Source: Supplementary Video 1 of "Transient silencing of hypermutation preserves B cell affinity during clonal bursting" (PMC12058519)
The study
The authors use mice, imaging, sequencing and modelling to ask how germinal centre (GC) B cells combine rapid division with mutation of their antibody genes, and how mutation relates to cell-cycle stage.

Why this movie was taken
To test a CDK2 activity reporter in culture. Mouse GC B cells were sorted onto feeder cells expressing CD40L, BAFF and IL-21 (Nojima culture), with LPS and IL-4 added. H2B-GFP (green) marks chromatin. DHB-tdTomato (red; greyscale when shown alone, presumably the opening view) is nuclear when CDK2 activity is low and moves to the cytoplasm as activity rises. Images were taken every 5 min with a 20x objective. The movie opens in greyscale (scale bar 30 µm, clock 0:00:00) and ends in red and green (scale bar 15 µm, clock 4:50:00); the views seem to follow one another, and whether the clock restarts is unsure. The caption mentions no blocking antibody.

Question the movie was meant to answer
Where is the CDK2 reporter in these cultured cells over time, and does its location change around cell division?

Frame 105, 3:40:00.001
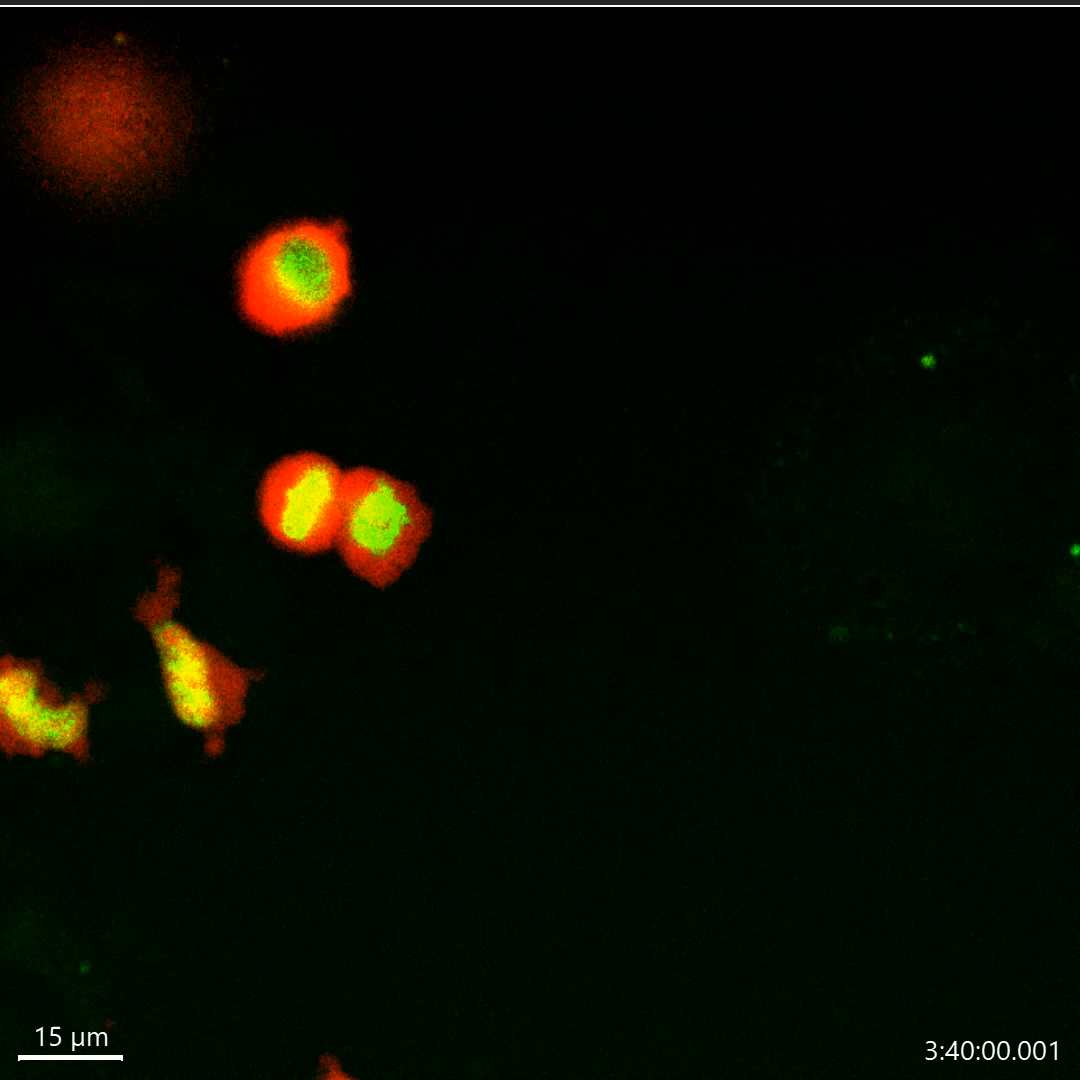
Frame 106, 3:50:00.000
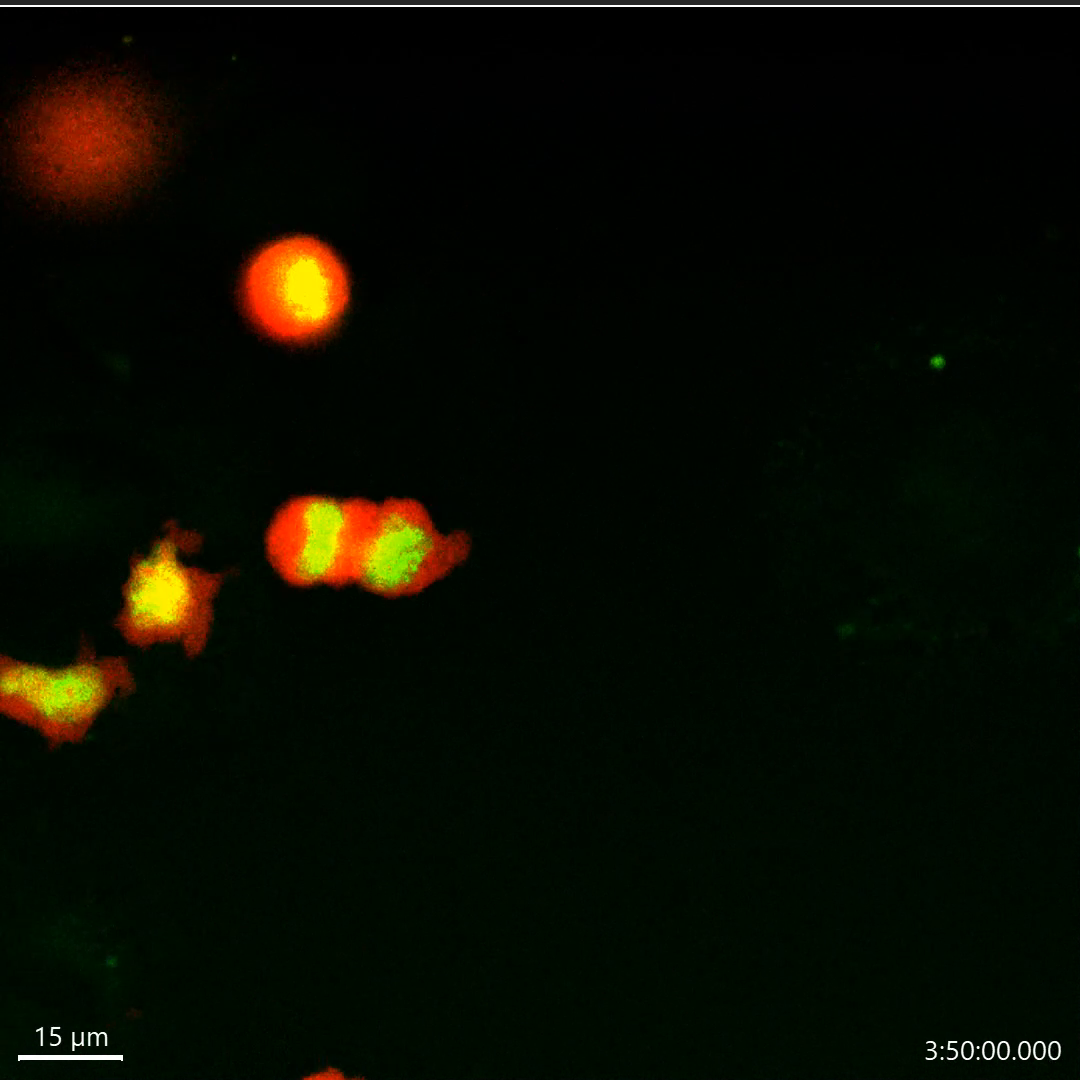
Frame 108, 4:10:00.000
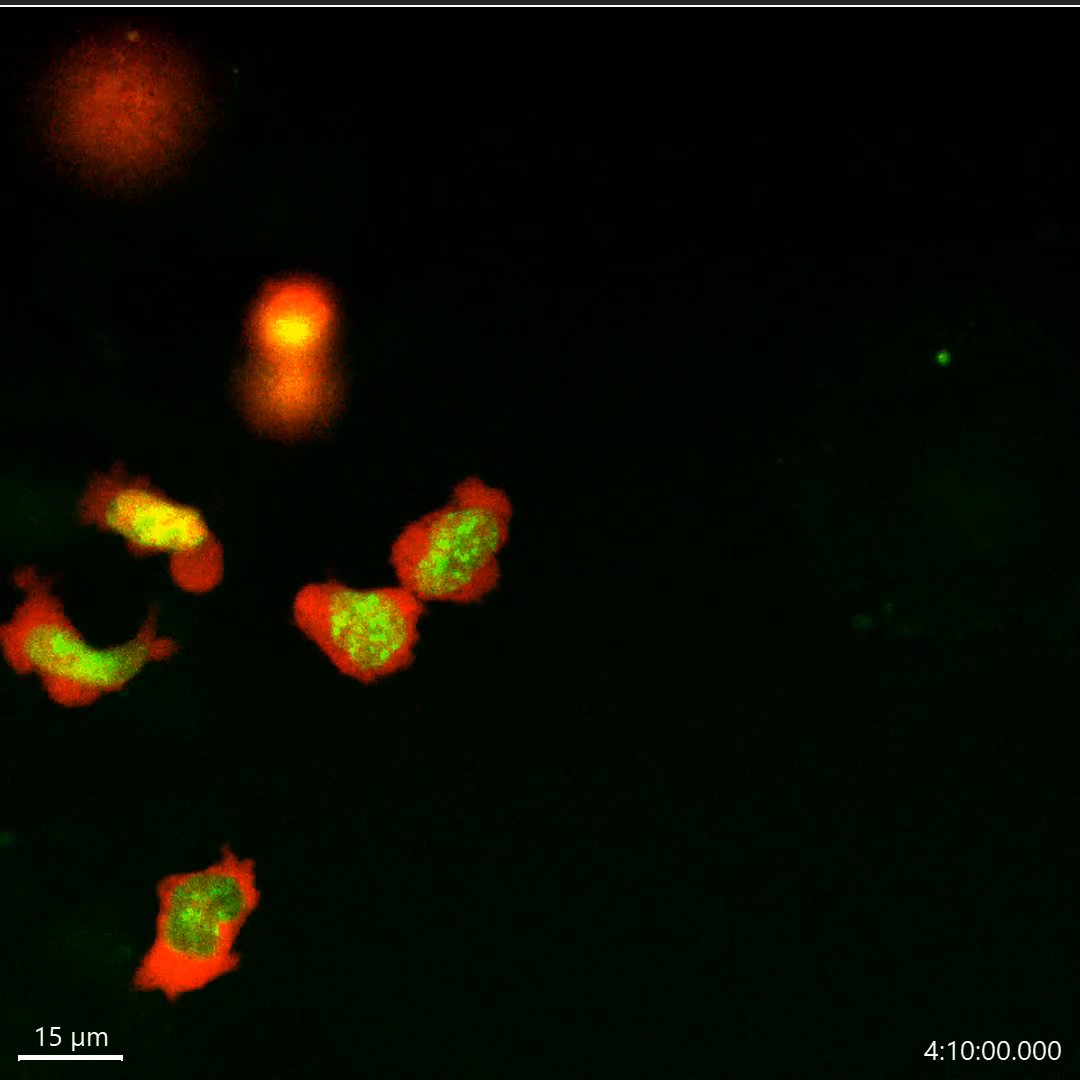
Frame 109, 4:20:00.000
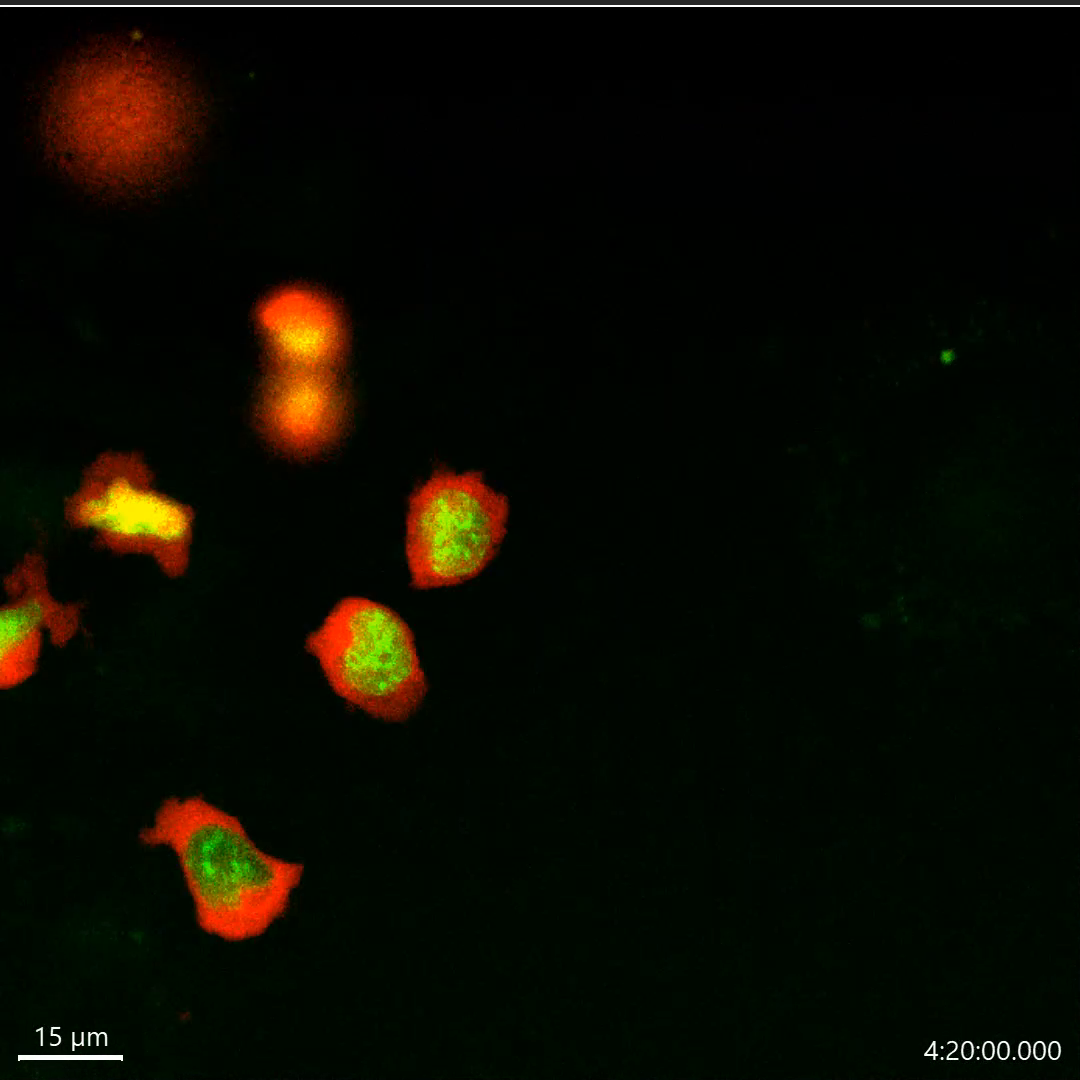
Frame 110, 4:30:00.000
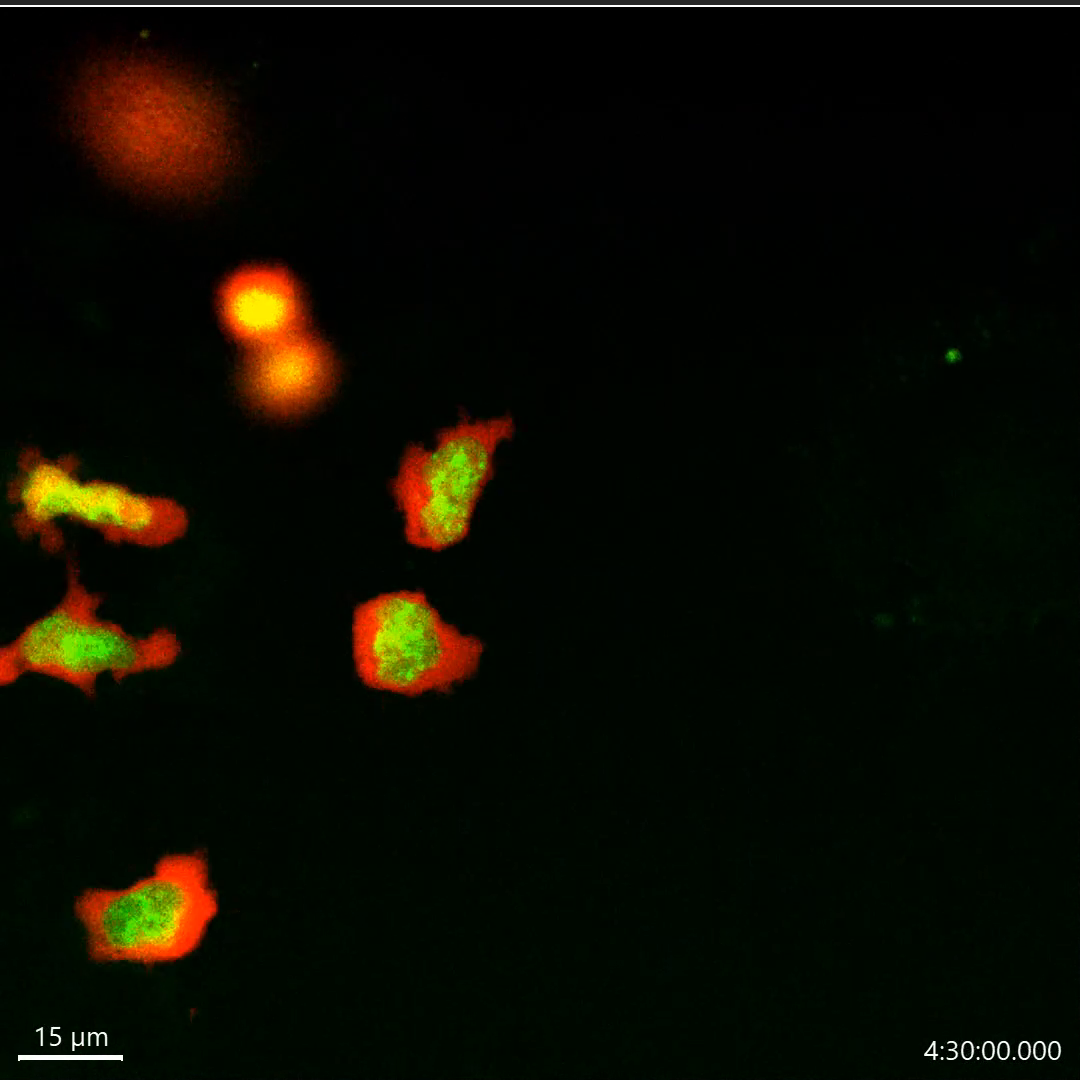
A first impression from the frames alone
Daughters seen at birth never show nuclear reporter enrichment, suggesting birth with intermediate CDK2 activity. Frames: about 30 min after cytokinesis both decondensed nuclei already hold less DHB-tdTomato than cytoplasm (about 70-75%), and one drops to about a fifth by 70 min. Neighbouring newborns instead show overlapping or central reporter for 40 to 100+ min. Established: in other proliferating cells, birth with intermediate CDK2 marks those that commit without pausing. Inference: this culture may contain both fast-track and pausing newborns, decided in the mother. Slow re-import, focus or a brief low state between frames are alternatives.

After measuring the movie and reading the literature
Newborn B cells start with CDK2 half on
Both daughters of one dividing germinal centre B cell never clearly gathered the CDK2 reporter in their nuclei and later pushed it out, as the source paper reports and illustrates with what appears to be this same division, while two newborn neighbours did hold it in their nuclei.

Three tests that the wider claim needs cannot be run on this movie: a nuclear-import control, a marker of S phase, and any reading of what the mother decided. What can be tested is where the reporter lies.

The observation holds for one division. Frames 114-126 show the CDK2 reporter alone at the clock times of the colour frames, so nuclei can be drawn from H2B-GFP and the reporter measured independently. The mother has a dark nucleus (C/N about 2.7), then mixes in mitosis at 0.90-0.92, a natural baseline. Both daughters (2 of 2) stay close to that baseline and then rise. One is 0.93-1.15 for 30 min and reaches 3.44 by 70 min; the other hovers at 1.0-1.2 for an hour and reaches 1.70 by 80 min.

Some measurements go the other way. Early ratios sit on either side of 1: the first daughter is below 1 in 81% of mask settings at 20 min, and a wider band dips once in each daughter, to 0.84 and 0.89. At 30 min the nucleus holds about 87% of the cytoplasm, and about 97% with a narrow band, so the quoted 70-75% overstates the early depletion.

The other 2 of 4 measurable newborns behave differently. Both cells of the 3:00 doublet are nuclear-biased; one passes 1.0 between 4:10 and 4:30, the other stays at 0.42-0.70 to 4:50. They show that the method can see nuclear reporter. They do not time import, because their anaphase precedes the clip. Nor do four cells prove two classes. The low one is partly saturated, thin and near the edge, with steps of up to 18 µm. If the two are sisters, their divergence argues against a fate fixed wholly in the mother.

The supported reading, for this pair, is birth with intermediate CDK2 activity that builds without a lasting low pause. This is the paper's own conclusion: no cells were observed entering a CDK2-low state, all were intermediate immediately after mitosis, and C/N reached 1.0 in a median 1.3 h. Fig. 3e matches this very division by layout; Fig. 3f,g gives many traces and a broad spread among daughters. The general principle, that CDK activity at mitotic exit marks cells that will cycle, is published in worms, and control through the mother is reviewed.

What remains new is one possible low-CDK2 cell and its possible sister, which the unsaturated 5 min data could settle. I rate the finding as real, ordinary and already in the source paper.

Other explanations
1. Slow re-import hides a low state, about 9%. For: no import control; early ratio near 1. Against: neighbours A and B have nuclear-biased reporter at 3:10 (0.70, 0.80). But their anaphase precedes the clip, so they do not prove that import is complete within 10 or even 30 min. Slow import also could not by itself take the nucleus below the cytoplasm later.

2. Brief or shallow low state between or within frames, about 6%. For: 10 min spacing; single dips to 0.84 and 0.89 in the wider band. Against: none approaches the 0.55 reference; the paper's 5 min traces do not reach it.

3. Focus, cell thickness or saturation, about 5% for D1/D2. Against: sharp cells, few saturated nuclear pixels from 30 min, agreement of both band types on the final rise. It is a serious possibility for neighbour A, whose nucleus is up to 68% saturated.

4. A separate question: two discrete classes of newborn, about 15%. For: 2 of 4 nuclear-biased, 2 of 4 not. Against: four cells cannot show two classes, and Fig. 3f,g reads as a broad continuous spread, 0.6 to 3 h below 1.0.

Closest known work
Nearest: PMC12058519, the source paper (opened): same movie, same claim, more cells. Left as new: only the unproven behaviour of neighbours A and B.

PMC7880687 (passages opened): worm and zebrafish CDK sensor; worm cells that will cycle exit mitosis at an intermediate, rising level, terminal divisions exit low, and CKI-1 in the mother is proposed to contribute. Same principle; differs in organism and cell type.

PMC7736809 (passages opened): review placing a first commitment point in the mother's mitosis; does not concern these cells.

PMC8703172 (passages opened): cites Spencer et al. 2013 on a CDK2 bifurcation at mitotic exit. Spencer itself (PMC4001917) could not be opened.

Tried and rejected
Videos 3 and 4 viewed for a repeat: no fair ratio possible from overlay colours in such small cells. Long grey view: many newborns look evenly filled or speckled for several frames and later show dark nuclei, but without a chromatin marker no ratios or counts were made. Upper dividing cell dropped: saturated and out of focus. First sensitivity script gave no output; rewritten as a check. Withdrawn from my first draft: that every mask setting is above 1 from 50 min (false: 5% of D1 settings at 60 min, and 0.99 in the narrow band at 50 min), and that neighbours prove import within 10 min.

